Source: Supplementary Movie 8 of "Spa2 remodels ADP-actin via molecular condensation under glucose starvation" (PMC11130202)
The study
The authors cut the cellular energy supply of living budding yeast, by removing glucose or adding the glucose analogue 2-deoxyglucose (2-DG), and test what Spa2, a scaffold protein of the polarisome, and pieces of it do in the cell and to purified actin.

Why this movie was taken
It compares three GFP-tagged pieces of Spa2 during energy starvation by 2-DG; a companion movie uses glucose removal. Left panel: cells with Spa2(1-535)-GFP; middle: Spa2(281-535)-GFP; right: Spa2(1-281)-GFP (numbers are amino acids; 1-281 is the predicted disordered region). The grey signal is GFP, so brightness shows where each piece is; actin is not labelled. Cells are stuck to coated coverslips and imaged by spinning disc confocal with structured illumination. The methods give 20 mM 2-DG plus 10 µM antimycin A for this type of treatment. The printed clock runs from 00:00 to 05:00 (min:s), over 6 frames; whether 00:00 is before or just after 2-DG addition is not stated. Scale bar 2 µm.

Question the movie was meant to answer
Does the distribution of each Spa2 piece within the cell change during 2-DG treatment, and do the three pieces differ?

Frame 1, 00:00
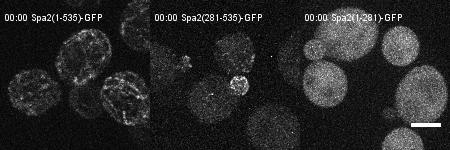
Budding yeast grow by polarising actin: formins assemble cables that guide secretory vesicles to the bud, while endocytic actin patches cluster at its cortex. Spa2 normally works at growth sites as a polarisome scaffold, bringing together the formin Bni1 and its partners. Here 2-DG blocks glycolysis and antimycin A, if included, blocks respiration, so ATP should fall. The movie asks which part of Spa2 determines where the protein goes as this happens.

The three pieces already occupy different places. Spa2(1-535) lies along strands and spots at the cortex and through the cell interior, most clearly in one cell where beaded strands run along its length. This pattern would fit binding to actin cables, but actin is unlabelled. Spa2(281-535) concentrates as puncta in small buds, with a weak haze and a few spots in larger cells, so this piece can still reach a polarised site without the disordered region. The puncta could be patch-like actin structures or other cortical sites. Spa2(1-281) spreads evenly through mothers and buds, so the disordered region alone shows no preferred site.

At least some cells therefore still look polarised. Because the timing of 2-DG addition is unknown, the Spa2(1-535) strands cannot be taken as an unstressed baseline.

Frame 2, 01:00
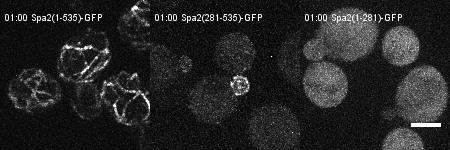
Within one minute, Spa2(1-535) gathers onto fewer, thicker and more continuous bundles. In the two best-resolved cells, the fine beaded strands and scattered cortical spots give way to long cables that cross the cell or curve along its edge and meet at junctions, and a third large cell, almost featureless before, now holds branching strands. The typical signal between strands falls by about a fifth to a third while each cell's total stays level or rises by up to about a tenth, so existing protein has probably redistributed; a minute is too short for much new synthesis. Falling ATP would probably slow actin turnover and myosin-driven movement, letting cables persist and coalesce, and this piece may help crosslink them. Actin is not labelled here, so it could also be loading onto cables already there, or assembling into strands itself. In a companion 2-DG movie, full-length Spa2 shares many bundles with the actin-cable marker Abp140 by 01:20, which favours actin.

The third cell also loses its round outline: its edge on one side draws in by about 0.2-0.5 µm. The cell body may be shrinking or being reshaped from within, though a tilt in the thin section could look similar.

Spa2(281-535) forms no cables. It stays in puncta in the bright bud, while the other bud's puncta rearrange and dim only slightly more than its surroundings, so nothing suggests lost polarity. Spa2(1-281) stays diffuse in round cells. So far, only the piece containing both regions makes this rearrangement; neither part does so alone.

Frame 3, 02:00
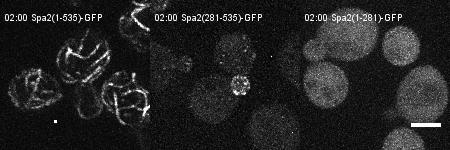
The Spa2(1-535) network stays bundled but is still being rearranged, so starvation has not yet locked it in place. In the upper central cell, the strand that crossed the cell almost straight now bends into a V, while the neighbouring bundles keep their roughly parallel course. In the cell beside it, the converging strands have given way to a long bundle, a curved one and a thinner link between them. Bundles probably slide, bend or join through residual motor activity or crosslinking, although some may simply enter or leave the thin optical section.

The cells do not move, but their outlines are not all stable. The third large cell now tapers to a corner where strands converge at its edge, and it has not regained the margin it lost. Stiff bundles could be pushing or holding out that corner while the cell body shrinks around them: in other work, glucose-starved yeast lose about 15% of their volume (PMC4811765). Spa2(1-281) cells stay round, so this is not a field-wide distortion, though these are few cells. The small cell between the others keeps only a weak, uneven cortical rim, so not every cell responds alike.

Spa2(281-535) remains punctate in the bright bud, and a few spots stand out in the larger cell above. The other bud keeps separate spots as its overall signal declines slowly, as bleaching would cause. Spa2(1-281) remains diffuse.

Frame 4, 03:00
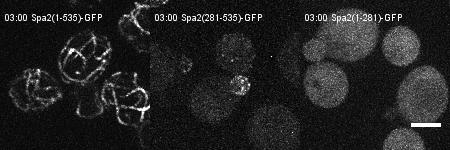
The Spa2(1-535) network is settling at different rates in different cells. In the upper central cell it is still remodelling: the V-shaped strand no longer spans the cell, its bright left corner now continuing into a hooked bundle, while the thick bundles on the opposite side give way to a longer curve following the lower cortex. The neighbouring cell keeps most of its main bundles in place, and the thin link between them becomes brighter and more continuous. That gain argues against a field-wide focus shift and suggests that material joins existing bundles, although individual strands could still move into or out of the section. Bundles that lengthen or slide in a small round cell would probably be bent along its cortex, and joining ends could make the curve continuous. Breakage and regrowth remain possible, since one minute separates the frames.

The small cell, which had only a weak rim, now concentrates Spa2(1-535) at bright corners joined by an arc. It may be starting the same change later or from less protein, or a different plane may have come into view.

Spa2(281-535) still marks puncta in the bright bud, with no cables, and Spa2(1-281) remains diffuse. Three minutes in, neither piece has acquired the bundled pattern, strengthening the case that bundling needs both regions together.

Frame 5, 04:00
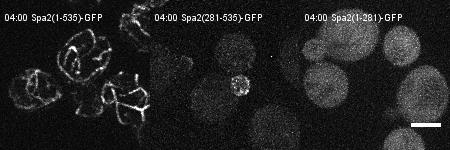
The Spa2(1-535) network is consolidating at its junctions while still changing shape. In the neighbouring cell, the link that began thin is now a thick, nearly straight bundle joining the long inner bundle to the main junction, and the rounded bundle has a sharp corner between straighter segments. Straight segments meeting at fixed nodes would fit stiff, crosslinked bundles, perhaps pulled taut by residual motors or by bundles zipping together. The link gains signal as the cell's overall signal slips slightly, so more Spa2(1-535) is probably collecting there, or more of the bundle lies in the section.

In the upper central cell, the arm of the hooked bundle that reached inward now folds back into a narrow hairpin, and the peaked strands near the top give way to a smoother curve that follows the cortex before turning inward. The length of visible strand is about the same as at three minutes, so bundles are being rearranged rather than clearly lost.

Spa2(281-535) puncta in the bright bud lie mainly around its edge and more evenly than at three minutes, still without cables, which fits attachment to the cortex. Spa2(1-281) remains diffuse, so the difference between the pieces holds at four minutes.

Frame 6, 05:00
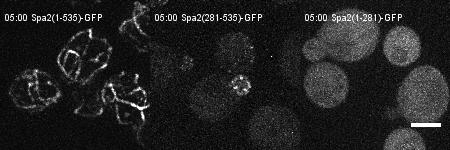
The Spa2(1-535) network is still being remodelled at five minutes, so starvation has not frozen it, but its main junctions hold. In the upper central cell, the hairpin opens into a broader loop, and the lower bundle straightens, as stiff or taut crosslinked cables might. The curve that turned inward at the top gives way to a short bright rod, with a faint strand crossing the cell below it, so pieces of one bundle may be leaving the thin section or separating. In the neighbouring cell, the inner bundle now meets the loop at the cell's edge at a bright node and bends where it joins the strong cross-link, perhaps by joining or zippering. That cross-link remains the most prominent bundle, having roughly doubled in signal since two minutes.

Spa2(281-535) puncta still lie around the bright bud's edge, fitting cortical attachment, and a few spots remain in the other bud and larger cells. Spa2(1-281) remains diffuse. The second region can thus reach cortical sites, but only the combined piece forms bundles here; whether these contain actin remains untested in this movie.

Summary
In growing yeast, Spa2 helps organise actin assembly at polarised sites. This movie asks which part of Spa2 sets its location as 2-DG blocks glycolysis and ATP presumably falls. At 00:00, Spa2(1-535) lies on fine beaded strands and cortical spots. By 01:00 it has gathered onto longer, thicker bundles that meet at junctions; the signal between them drops by about a fifth to a third while cell totals do not fall, so existing protein has probably redistributed. From 02:00 to 05:00 the bundles bend, loop and rearrange inside stationary cells, while one link between junctions roughly doubles in signal. At least one cell also becomes angular. Slower actin turnover plus crosslinking by this piece could explain the bundles, but recruitment to existing cables or self-assembly could too. Spa2(281-535) stays mainly as cortical puncta in small buds, without cables, and Spa2(1-281) stays diffuse. The disordered region alone therefore shows no preferred site, the second region can reach cortical sites, and only the piece containing both shows a bundled network.

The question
Partly answered. The three pieces clearly differ in every frame, and only Spa2(1-535) reorganises strongly, from fine strands at 00:00 to bundles at 01:00 that continue rearranging through 05:00. Spa2(281-535) puncta shift without a new pattern, and Spa2(1-281) dims, probably by bleaching, without visibly redistributing. Neither region alone shows the rearrangement, at the levels expressed here. The companion glucose-removal movie shows the same three patterns and bundling by 01:00, so the response is not peculiar to 2-DG. The link to energy loss is still indirect: the time of 2-DG addition is unknown, and there is no untreated control or ATP readout here, although 2-DG with antimycin A is reported to lower yeast ATP by more than 95% (PMC4850707). Few cells are shown, and without an actin label this movie cannot identify the bundles. In another companion 2-DG movie, full-length Spa2 shares many, though not all, bundles with the actin-cable marker Abp140 by 01:20, making actin the likeliest core.

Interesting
First, Spa2(1-535) bundles curve along the cortex and form loops and hairpins through 05:00. Long, stiff bundles may be buckling in a small cell, or residual motors may be bending them. I am fairly confident of the shapes, less so of the cause. Faster 3D imaging with an actin label, with and without myosin inhibition, would test this.

Second, Spa2(281-535) still marks small buds at 05:00. In other work, live yeast starved of glucose for 30 minutes had lost the polarised pattern of actin patches but kept cables (PMC5349148), so five minutes may be too early for loss, or this piece may be held by a polarity or membrane partner. Full-length Spa2 also keeps a bright bud cap past five minutes in the companion 2-DG movie. I am moderately sure of the retention. Co-imaging actin and polarity markers, and adding latrunculin, would help.

Third, one Spa2(1-535) cell draws in an edge by about 0.2-0.5 µm by 01:00 and tapers to a corner by 02:00, and the small cell shows bright corners by 03:00, while Spa2(1-281) cells stay round. Starved yeast lose volume (PMC4811765), and stiff bundles may shape the shrinking cell body. Confidence is low to moderate, because tilt or focus could contribute. A membrane and a cell-wall marker imaged in 3D, with and without latrunculin, would show whether bundles deform the membrane.

